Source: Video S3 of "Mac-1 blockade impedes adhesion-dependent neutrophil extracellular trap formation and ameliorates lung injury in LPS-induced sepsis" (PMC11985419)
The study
The authors place human blood neutrophils on endothelial cells or on glass coated with the adhesion molecule ICAM-1, add bacterial products or patient plasma, and test whether adhesion and integrins affect the release of neutrophil extracellular traps (NETs, extracellular DNA carrying antimicrobial proteins).

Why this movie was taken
It is the LPS condition in a set that also has unstimulated, PMA and LTA conditions. Neutrophils were left on ICAM-1-coated glass for 30 min, loose cells were removed, and LPS was added (100 ng/mL in the methods). No blocking antibody is listed. Single panel, apparently fluorescence over bright field. Hoechst 33342 (blue) labels nuclei; Sytox green (green), a DNA dye that does not cross intact membranes, is used to label extracellular DNA. Recorded every 5 min for 4 h; the file has 490 frames, so playback frames are not separate time points. No clock is seen in the frames shown. Scale bar 50 µm.

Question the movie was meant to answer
How do adherent neutrophils behave over 4 h with LPS, and does the DNA signal outside intact cells change?

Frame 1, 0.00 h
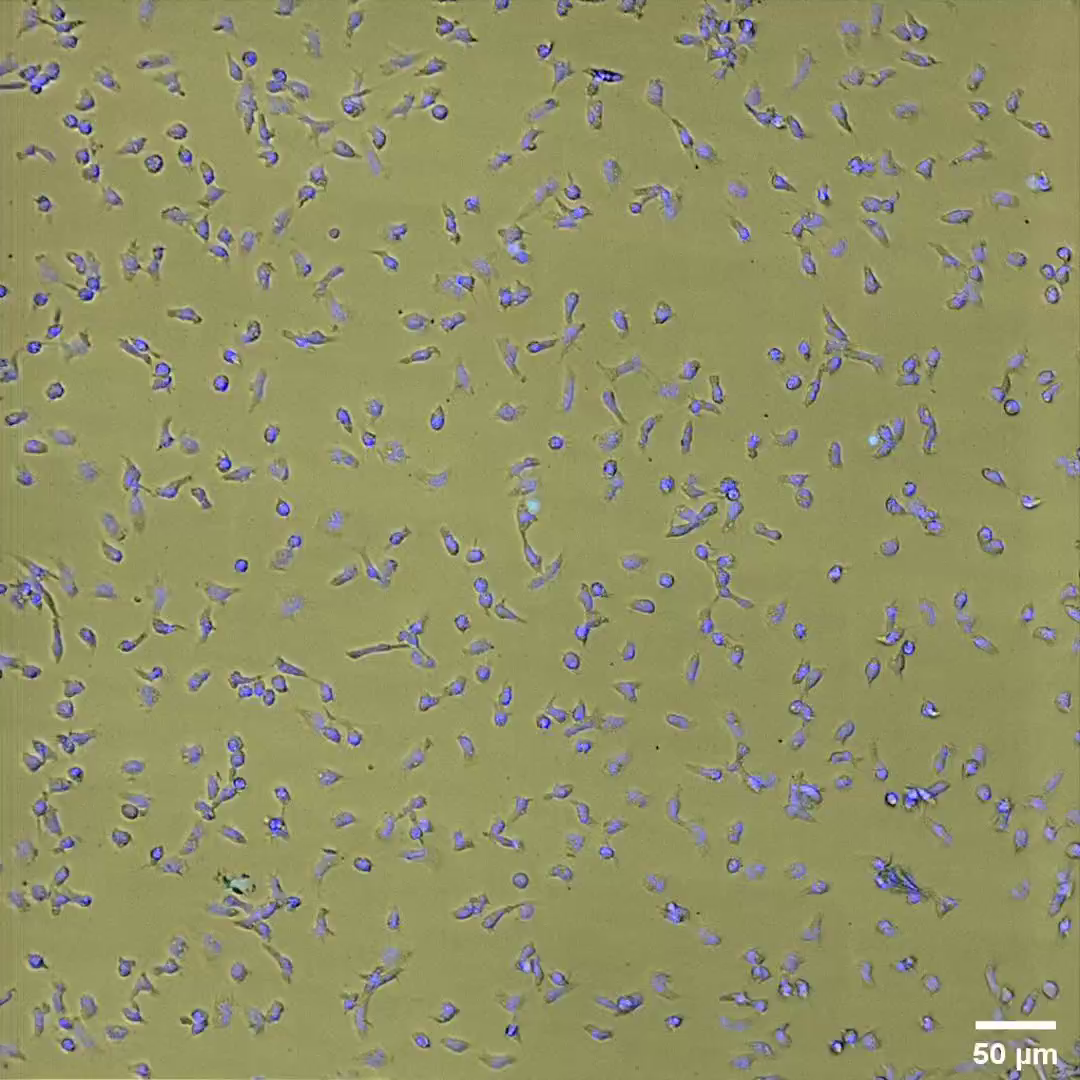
These are human neutrophils, short-lived blood phagocytes, held on ICAM-1, the endothelial ligand that their β2 integrins LFA-1 and Mac-1 bind. In vessels, this bond lets a neutrophil stop, spread and crawl; integrin signalling through Src-family kinases and Syk also reshapes actin and lowers the threshold for oxidant production and degranulation. LPS is known to act through TLR4 with CD14 and MD-2, priming neutrophils and often prolonging their survival. The experiment asks whether, in already adherent cells, it also drives NET release, in which chromatin decondenses and escapes through ruptured nuclear and plasma membranes.

At the start the cells are already engaged with the substrate: many are elongated or drawn out into tails, as expected of polarised, probably crawling cells, while others remain compact and round or lie flat with fainter Hoechst-stained nuclei. Some touch in chains and small clusters. Nearly all exclude Sytox, so their membranes are intact; only a few spots are positive, and I see no spread-out DNA clouds or strands. Those few are probably cells damaged during isolation or plating, since Sytox marks any exposed DNA, including that of necrotic cells, and cannot by itself identify a NET. This is an adherent, largely viable baseline; motility needs later frames.

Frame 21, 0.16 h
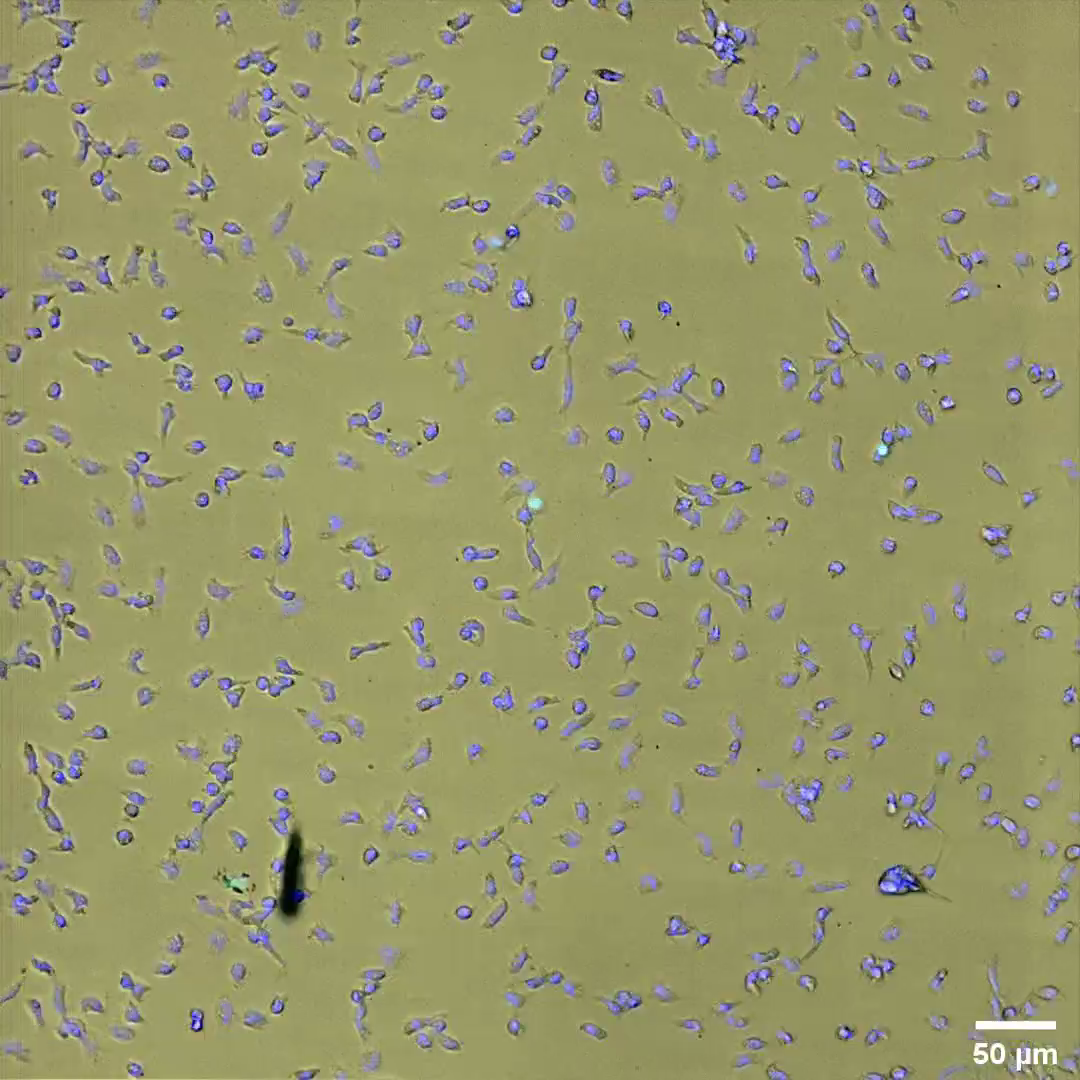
The neutrophils are crawling, which settles the question left open at baseline. Within about ten minutes many cells have changed position, shape and neighbours, and chains have broken and re-formed, while some flat, spread cells have stayed in place. The central Sytox-positive body stays within about 2 µm, as expected of a dead cell that can no longer drive actin, but the one to its upper right shifts by up to 13 µm beside living cells, which probably push or drag it. Both brighten with little change in size, so more dye is reaching their DNA. Crawling needs integrin bonds to ICAM-1 that form at the front and release at the rear; five-minute sampling is too coarse to follow most individual paths.

Near the lower right, a loose, spiky group has drawn together into one dense aggregate trailing thin processes, and the upper cluster has also tightened. Neutrophils can bind one another through β2 integrins, and in other settings they recruit neighbours with LTB4; either could contribute here, but chance contact is also possible. The aggregated cells still exclude Sytox, and no DNA clouds appear: this is early motility and cell–cell adhesion, without visible NET release.

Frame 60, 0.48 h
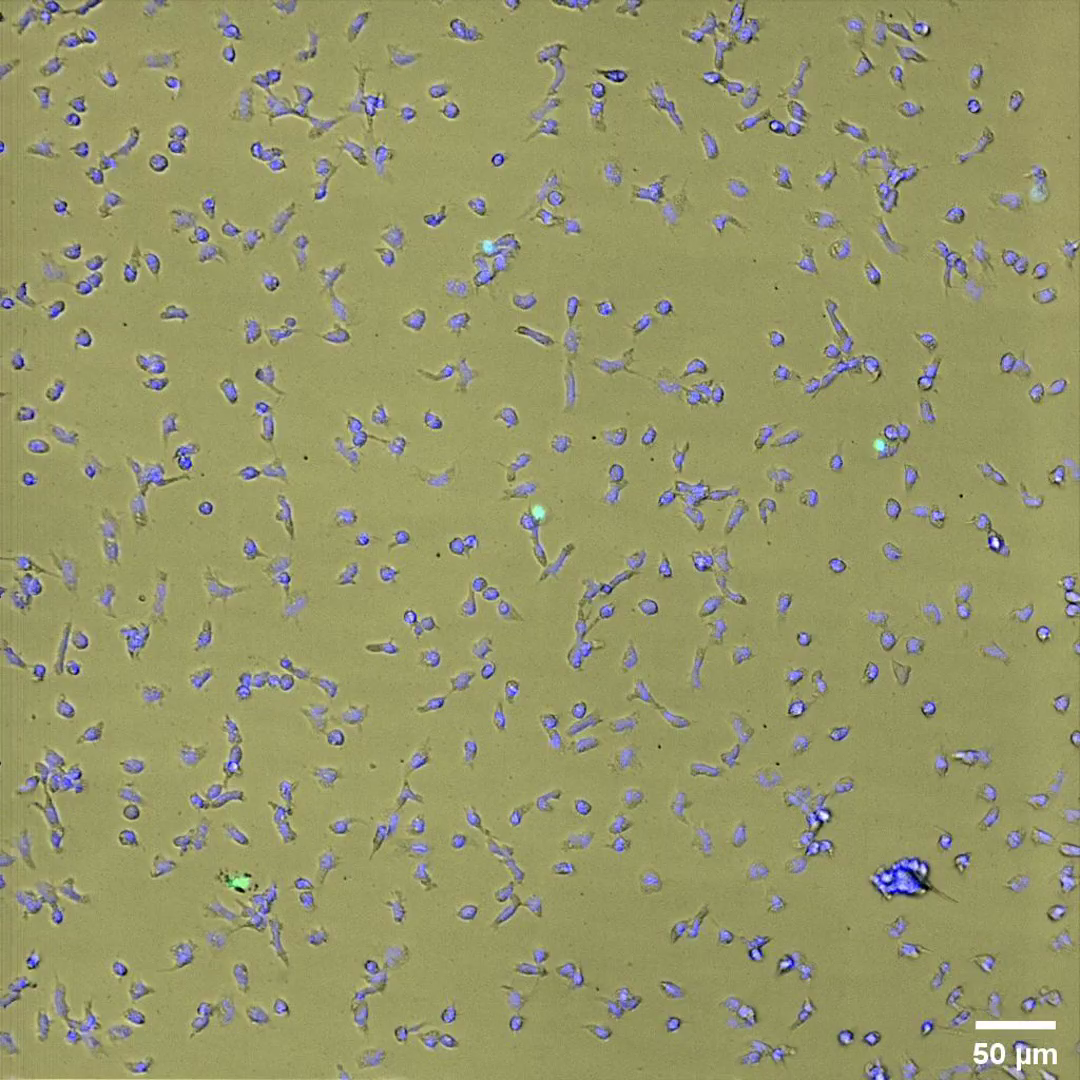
The adherent neutrophils keep crawling and regrouping, but only one cluster is clearly growing. The dense aggregate near the lower right has become larger and lumpier, its footprint rising from about 440 to 770 µm² with more nuclei packed together. The small group just above it, near its long process, is gone, so those cells probably joined it. Growth by recruitment would fit swarming, in which LTB4 attracts neighbours and β2 integrins help hold them together, but no chemoattractant is measured here and collisions among sticky crawling cells could also contribute.

Other contacts prove reversible: the upper cluster, which had tightened, has opened into a loose branched group, and a clump right of centre formed and then spread out again. Living neutrophils have also gathered beside the Sytox-positive body above centre, perhaps drawn to a dying cell or meeting it by chance.

The large aggregate still excludes Sytox. The signal stays in the few cells that were weakly positive at the start. Most are still compact and are brightening as dye reaches more of their DNA, but the pale one near the upper right edge shows a smooth Hoechst ball instead of a lobed nucleus, so its chromatin has probably loosened. Clustering and motility proceed without visible NET release.

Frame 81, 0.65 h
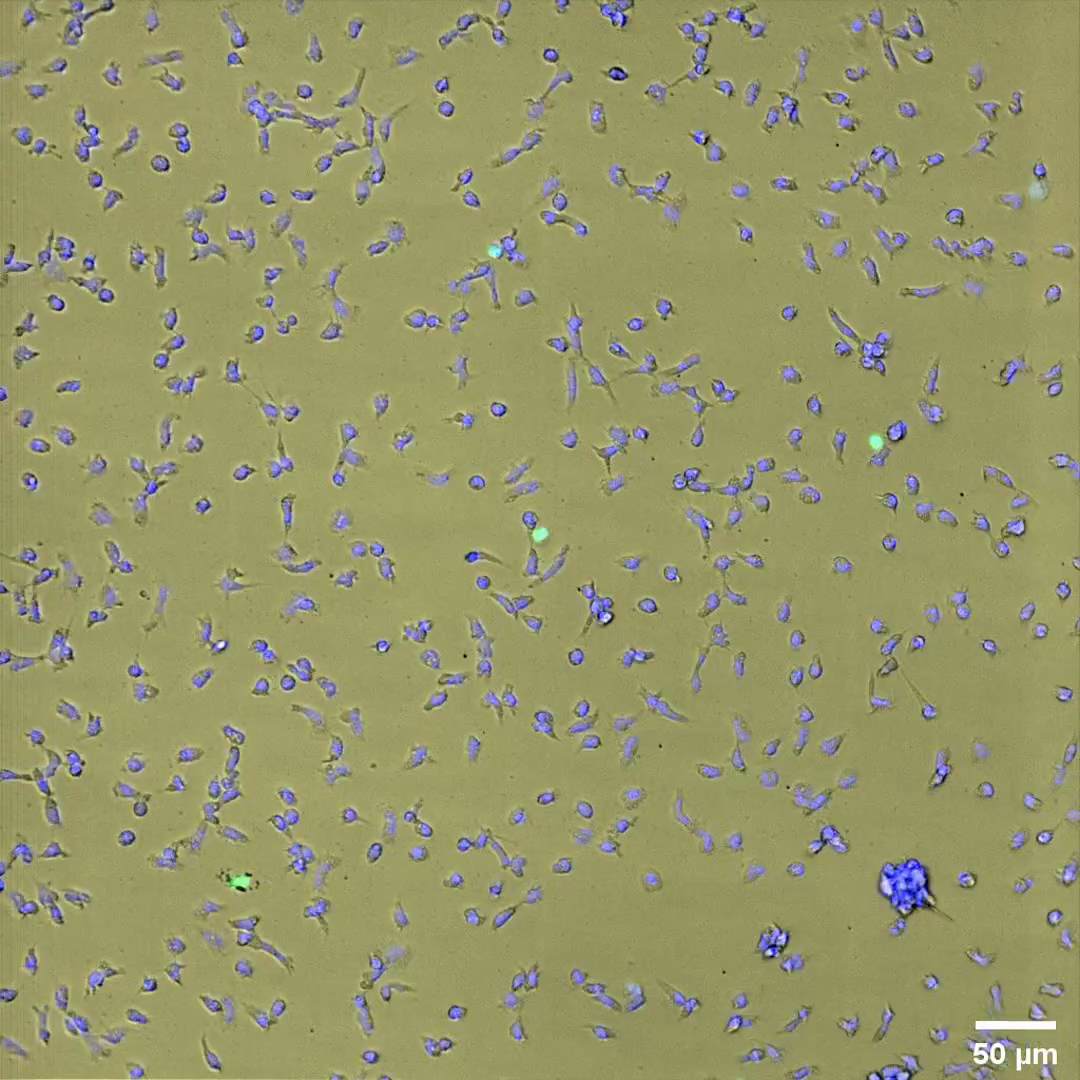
The large aggregate is behaving as a cohesive body while still growing. It has rounded from an oblong clump into a compact, lumpy rosette, still trailing its process, probably through actomyosin tension and neutrophil–neutrophil adhesion. Its footprint has risen from about 770 to 1,100 µm², including one cell now touching its lower side. A file of neighbours extended right up to it and then broke up, so some of those cells probably joined, as recruitment in a swarm or chance capture by a sticky mass would predict.

Smaller clusters are also tightening: one has formed just to its lower left, and branched chains right of and below centre have drawn into knots. Elsewhere, crawling cells separate, one pulling out a long thin tether, as if its rear adhesion was slow to release.

The Sytox-positive body at centre moved about 10–15 µm while a living neutrophil pressed against it, then was left exposed; it was probably pushed or dragged. The aggregates still exclude Sytox, and I see no DNA cloud, though one cell near the bottom has a paler, looser Hoechst signal and needs following.

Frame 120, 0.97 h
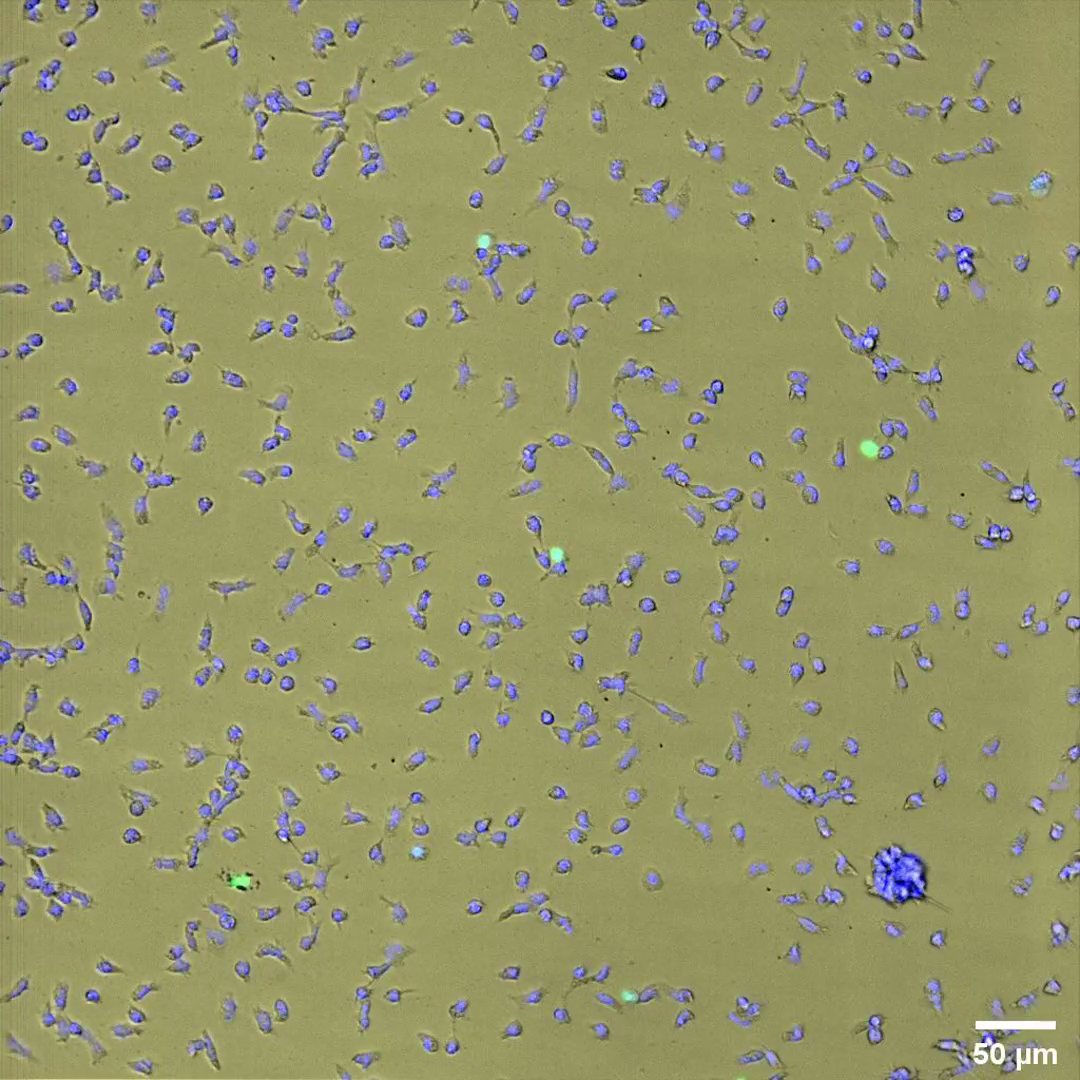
A few adherent neutrophils are now losing membrane integrity, while the rest keep crawling, and they do not all fail in the same order. In the pale cell flagged near the bottom, the Hoechst signal loosened first and Sytox followed; in other work, chromatin swells before the plasma membrane ruptures in NETosis (PMC6138659), so that route is possible here. In another cell, left of centre in the lower half, Sytox enters while the nucleus is still compact, about 7 µm wide, which fits necrosis or late apoptosis better. A small positive spot has also appeared at the lower edge of the field. None shows a spreading cloud or strands, so the kind of death remains unproven.

The large aggregate has grown only slightly, smoothing back into a rosette after a lumpier phase. The small cluster to its lower left has gone; its cells may have joined or dispersed. Another cluster just above it tightened, then opened into a chain, so nearness to the aggregate does not guarantee capture. Recruitment remains plausible but selective, and the aggregate still excludes Sytox.

The central dead cell has shifted again with living neutrophils against it, strengthening the idea that they push or drag it.

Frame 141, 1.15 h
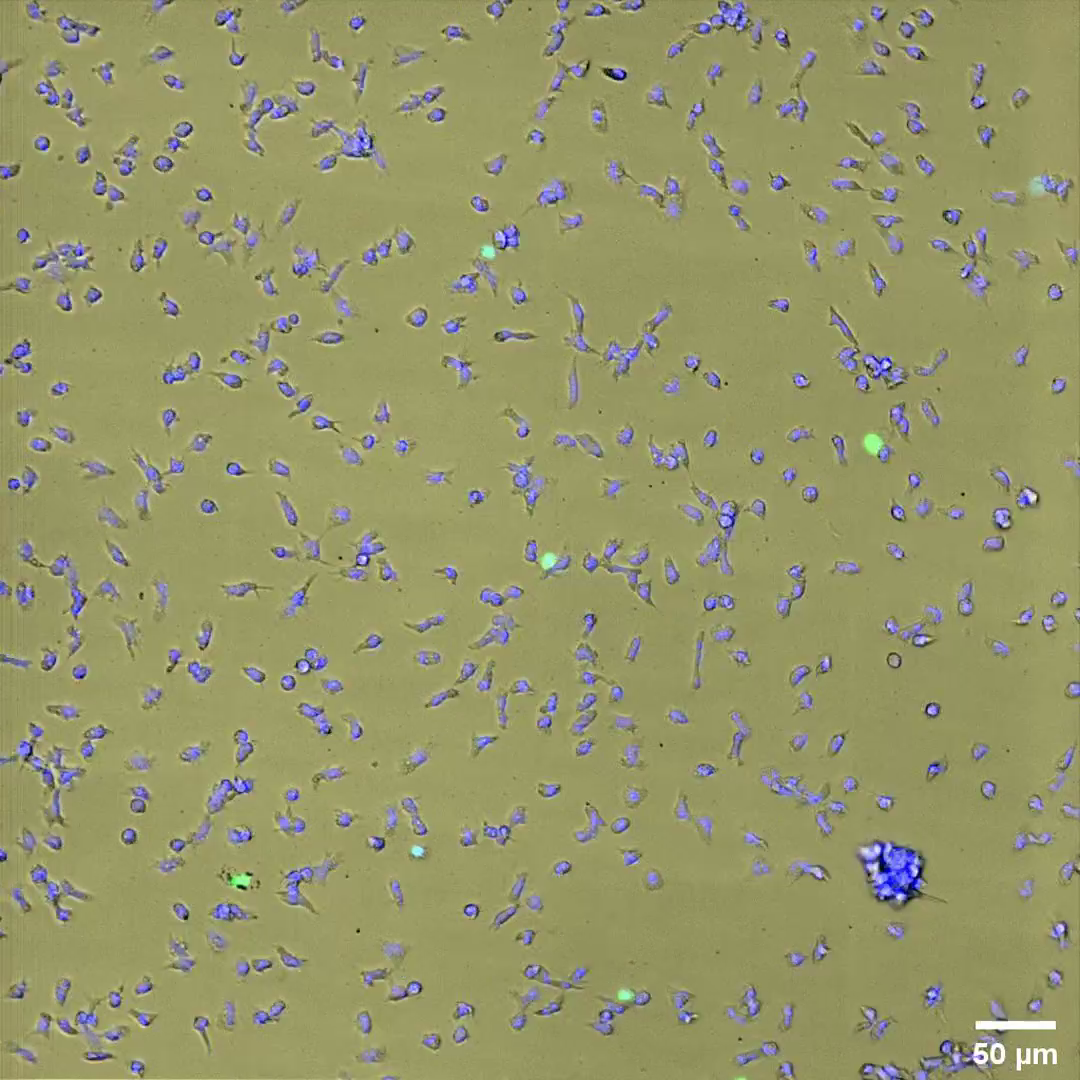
The adherent neutrophils keep making and breaking contacts, and the cluster up and to the left of the large aggregate shows this best: it drew into a tight knot, then relaxed into a flat chain within about ten minutes. A knot right of centre also tightened and partly loosened, while the branched chain in the upper left contracted into a compact clump. Such reversibility suggests that actomyosin pulling and integrin-type cell–cell bonds are balanced against crawling on ICAM-1.

The large aggregate, by contrast, has broadened by about a fifth, from roughly 1,140 to 1,400 µm², with a paler bulge on its side facing that cluster. A cell sitting between the two is no longer there and may have joined, though part of the bulge could be existing cells piled higher, out of focus.

The weakly Sytox-positive cell left of centre in the lower half is now brighter yet still compact, confirming lasting membrane failure. The long-dead body on the right is instead swelling to about 12 µm as its Hoechst signal thins, so its DNA is unpacking within the cell remnant. The pale, diffuse cell near the upper right edge now has living neutrophils against it. I see no strands or expanding DNA cloud outside the cells, so dye entry remains confined to isolated cells.

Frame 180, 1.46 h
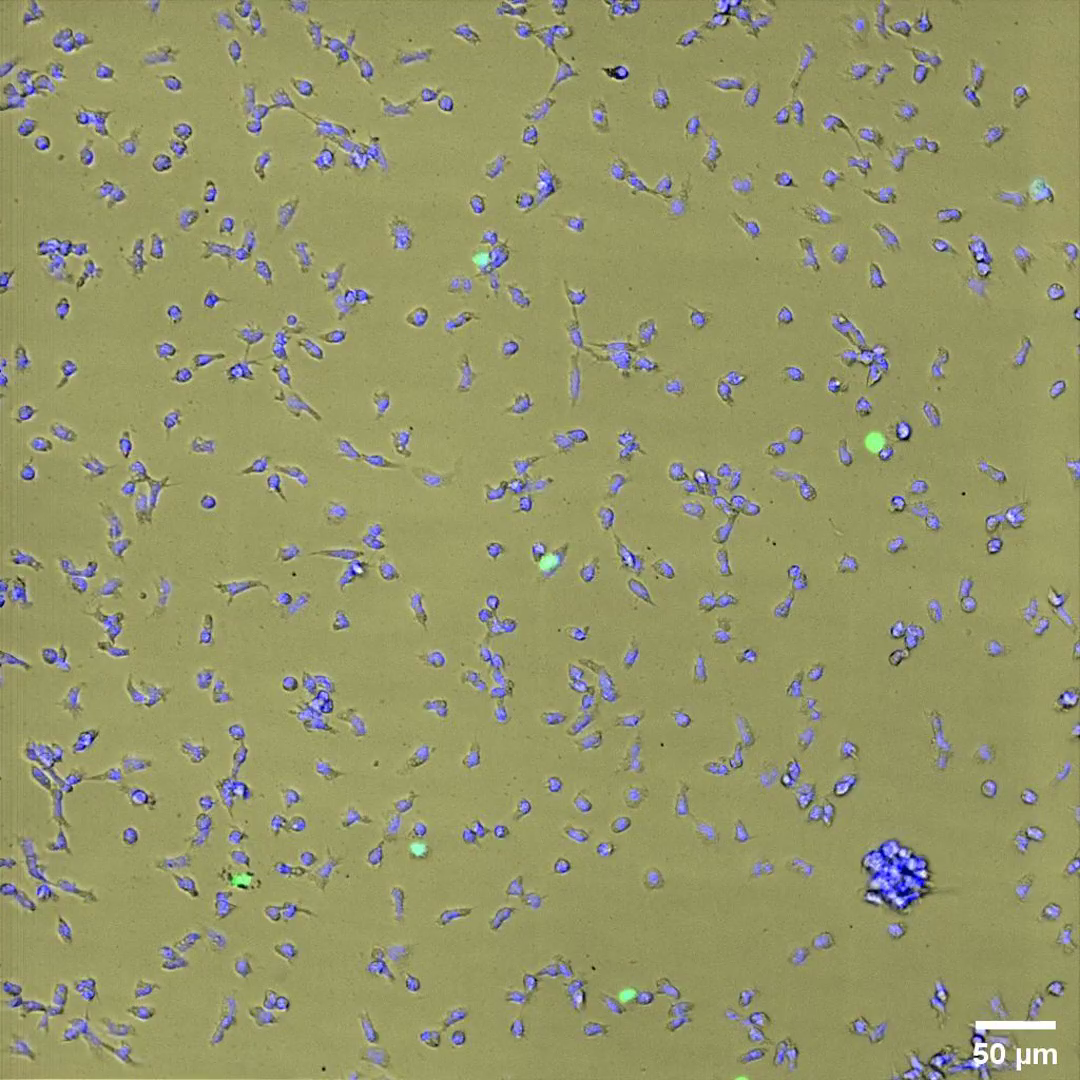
The neutrophils are testing contacts and letting most of them go. The cluster up and to the left of the large aggregate, the branched chain right of centre and the file of cells below centre each drew into a knot within about ten minutes, then opened again. A new small clump has formed in the lower left half. Such cycles fit actomyosin contraction working against renewed crawling on ICAM-1, with bonds too weak or signals too brief to hold the cells together.

The large aggregate stays together but is plastic: it rounded up, narrowed into an oblong, then flattened into a broad rosette with distinct nuclei. The pale bulge is gone, so it was more likely piled-up, out-of-focus cells than lasting growth; I see no clear recruitment here.

The central dead cell shifted several micrometres and came back amid neighbouring neutrophils, which fits passive tugging. Sytox stays in the same few compact bodies, and the aggregate excludes it, so there is still no visible NET release.

